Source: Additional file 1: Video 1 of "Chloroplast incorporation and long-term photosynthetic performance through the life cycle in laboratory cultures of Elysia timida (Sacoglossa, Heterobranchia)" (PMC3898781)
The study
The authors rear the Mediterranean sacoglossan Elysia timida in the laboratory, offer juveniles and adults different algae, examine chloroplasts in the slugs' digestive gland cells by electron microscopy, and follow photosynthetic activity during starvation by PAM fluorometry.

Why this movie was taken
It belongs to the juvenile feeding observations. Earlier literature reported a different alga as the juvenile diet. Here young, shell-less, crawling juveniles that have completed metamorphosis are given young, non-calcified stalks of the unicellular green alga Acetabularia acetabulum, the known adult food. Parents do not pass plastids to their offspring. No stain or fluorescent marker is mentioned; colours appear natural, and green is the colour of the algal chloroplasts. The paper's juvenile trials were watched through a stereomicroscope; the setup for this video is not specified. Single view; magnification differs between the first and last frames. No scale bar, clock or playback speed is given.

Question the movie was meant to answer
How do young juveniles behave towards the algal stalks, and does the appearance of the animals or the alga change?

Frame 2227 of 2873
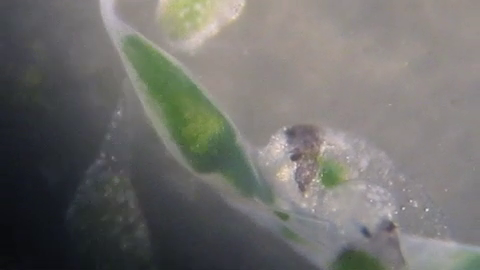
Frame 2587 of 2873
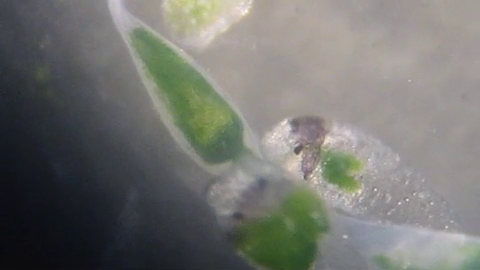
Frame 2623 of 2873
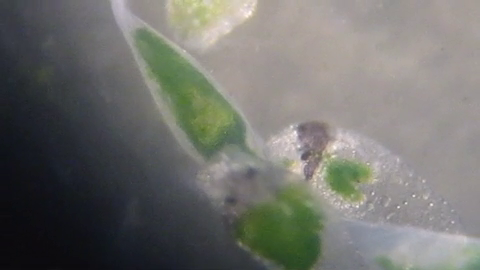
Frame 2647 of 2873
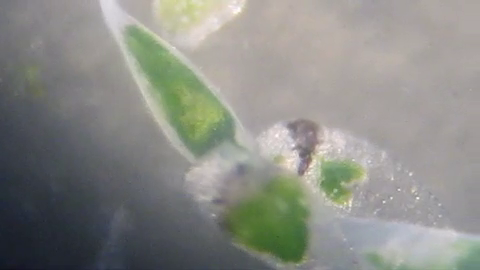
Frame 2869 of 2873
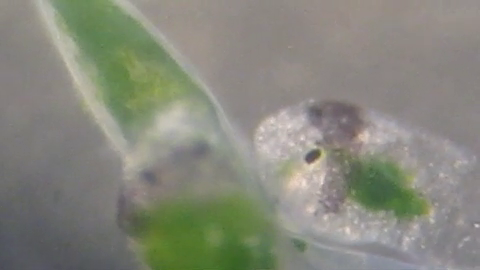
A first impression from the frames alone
Algal cytoplasm retreats to a rounded end, then extends back along one wall. Seen: the neck present at 2377 is gone by 2459, leaving a rounded end. A green point then appears, lengthens by 2623 and is a broad tapering band by 2705-2787, along the wall nearest the feeding juvenile's head. Established knowledge: giant algal cells move cytoplasm by streaming and can contract from wounds and re-extend. Inference: the one-sided return could be the alga's recovery, suction through a puncture on that side, or a pressure change when the second animal moved. A reversal within a feeding bout would mean a drained site can be resupplied.

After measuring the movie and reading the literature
Crawling slug head merely hides the algal neck
The green algal contents do not visibly pull back and flow out again: a second young slug crawls between the camera and the stalk, covers the green neck with its pale blurred head, and uncovers one edge when it slides aside.

Juvenile Elysia timida feed by sucking out the green contents of an Acetabularia stalk. The first reader saw the lower green neck vanish near frame 2459, leaving a rounded end, and then a band grow back along one wall, and suggested that a drained site can be resupplied. This is one event on one stalk, and the movie cannot see beneath the animal involved.

The change on screen is real: wall-side greenness falls from 0.13 to about zero and returns to 0.155, while the upper stalk stays at 0.33-0.36. But what replaces the green is a slug. A second, already green juvenile crawls between alga and lens, and its pale, blurred snout climbs the neck from the tip. Over 41 sampled frames the former neck area is a median 3% green, and the rest is mostly brighter than before. The apparent end of the green moves with the head (Spearman 0.78, coarse proxy, dependent frames).

The return has the same cause. Between 2666 and 2696 the animal slides toward the free side, and a strip appears along the old wall contour. It is one-sided because the other half is still under the head. A brief earlier reappearance near 2581 is lost again when the head moves back.

A control inside the movie shows that a juvenile can hide green this completely. Another juvenile crossing the same stalk takes a mid-stalk patch from 0.40 to 0.04 and, once past, back to 0.42.

Three measurements do not fit perfectly. The green edge lies 2-3 pixels nearer the wall afterwards, more than the wall's own shift of 1-2 pixels explains. A small clump below reappears 6-8 pixels away. The control patch did not brighten at its lowest point, where dark head pigment lay over it. A slight turn of the alga or slight draining before covering would account for the first two; neither was tested.

Seen: an animal covers and then uncovers the neck. Inferred: the neck stayed in place underneath. The first reader's own refuting condition is met, and I put occlusion at about 95%.

The parts of the paper read use this video only to show transparent juveniles turning green. All five figures were opened; none follows the alga over time. The searches found no report of refilling, and there is none here to explain.

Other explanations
1. Real retreat and re-extension by streaming or wound recovery (about 2-3%). For: neck unseen for about 200 frames; edge 2-3 px nearer the wall afterwards. Against: the apparent end follows the head, the return is step-like as the head leaves, contour nearly the same. Untested: no unobstructed view, wounding control or inhibitor.
2. Suction or pressure change moving the neck (about 1-2%). Against: same evidence; the dense mass above keeps its position and colour.
3. Focus, refraction or illumination alone (about 1%). Lighting or stage jumps occur near 2631-2646, but upper-stalk greenness is stable.
Compatible with the main reading: slight thinning of cytoplasm on the feeding side before covering (a notch seems to deepen 2346-2421; not separately measured) or a small shift of the alga, either of which could give the 2-3 px difference.

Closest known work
PMC3898781 (opened, parts): same movie; reports greening by uptake of algal sap, nothing on reversal. PMC5636068 (opened, passages): juvenile E. timida reared with Acetabularia and chloroplast digestion; the passages returned do not describe contents moving in the alga during feeding. PMC4408836 (not opened; title and abstract opening only): review of siphonous algae, a lead only. Three searches gave no paper on refilling of a punctured stalk. Nothing is left as new: the event is explained by an animal in the light path.

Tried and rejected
Kymographs along the neck axis, wall-side line and two cross-sections: no neck edge seen moving independently of the head. No near-duplicate frames; intensity jumps at 261-341 and 2641-2646 are lighting or stage changes. The fixed window for the small clump was filled by the animal's green gut while covered and is not used as a signal. Automatic two-eye tracking also picked up the feeding juvenile's eye and wall shadows, so it is not used as a correlation. Tracking single chloroplast clumps in the band was not tried because texture is blurred. Needle wounding and actin inhibitors cannot be run here.

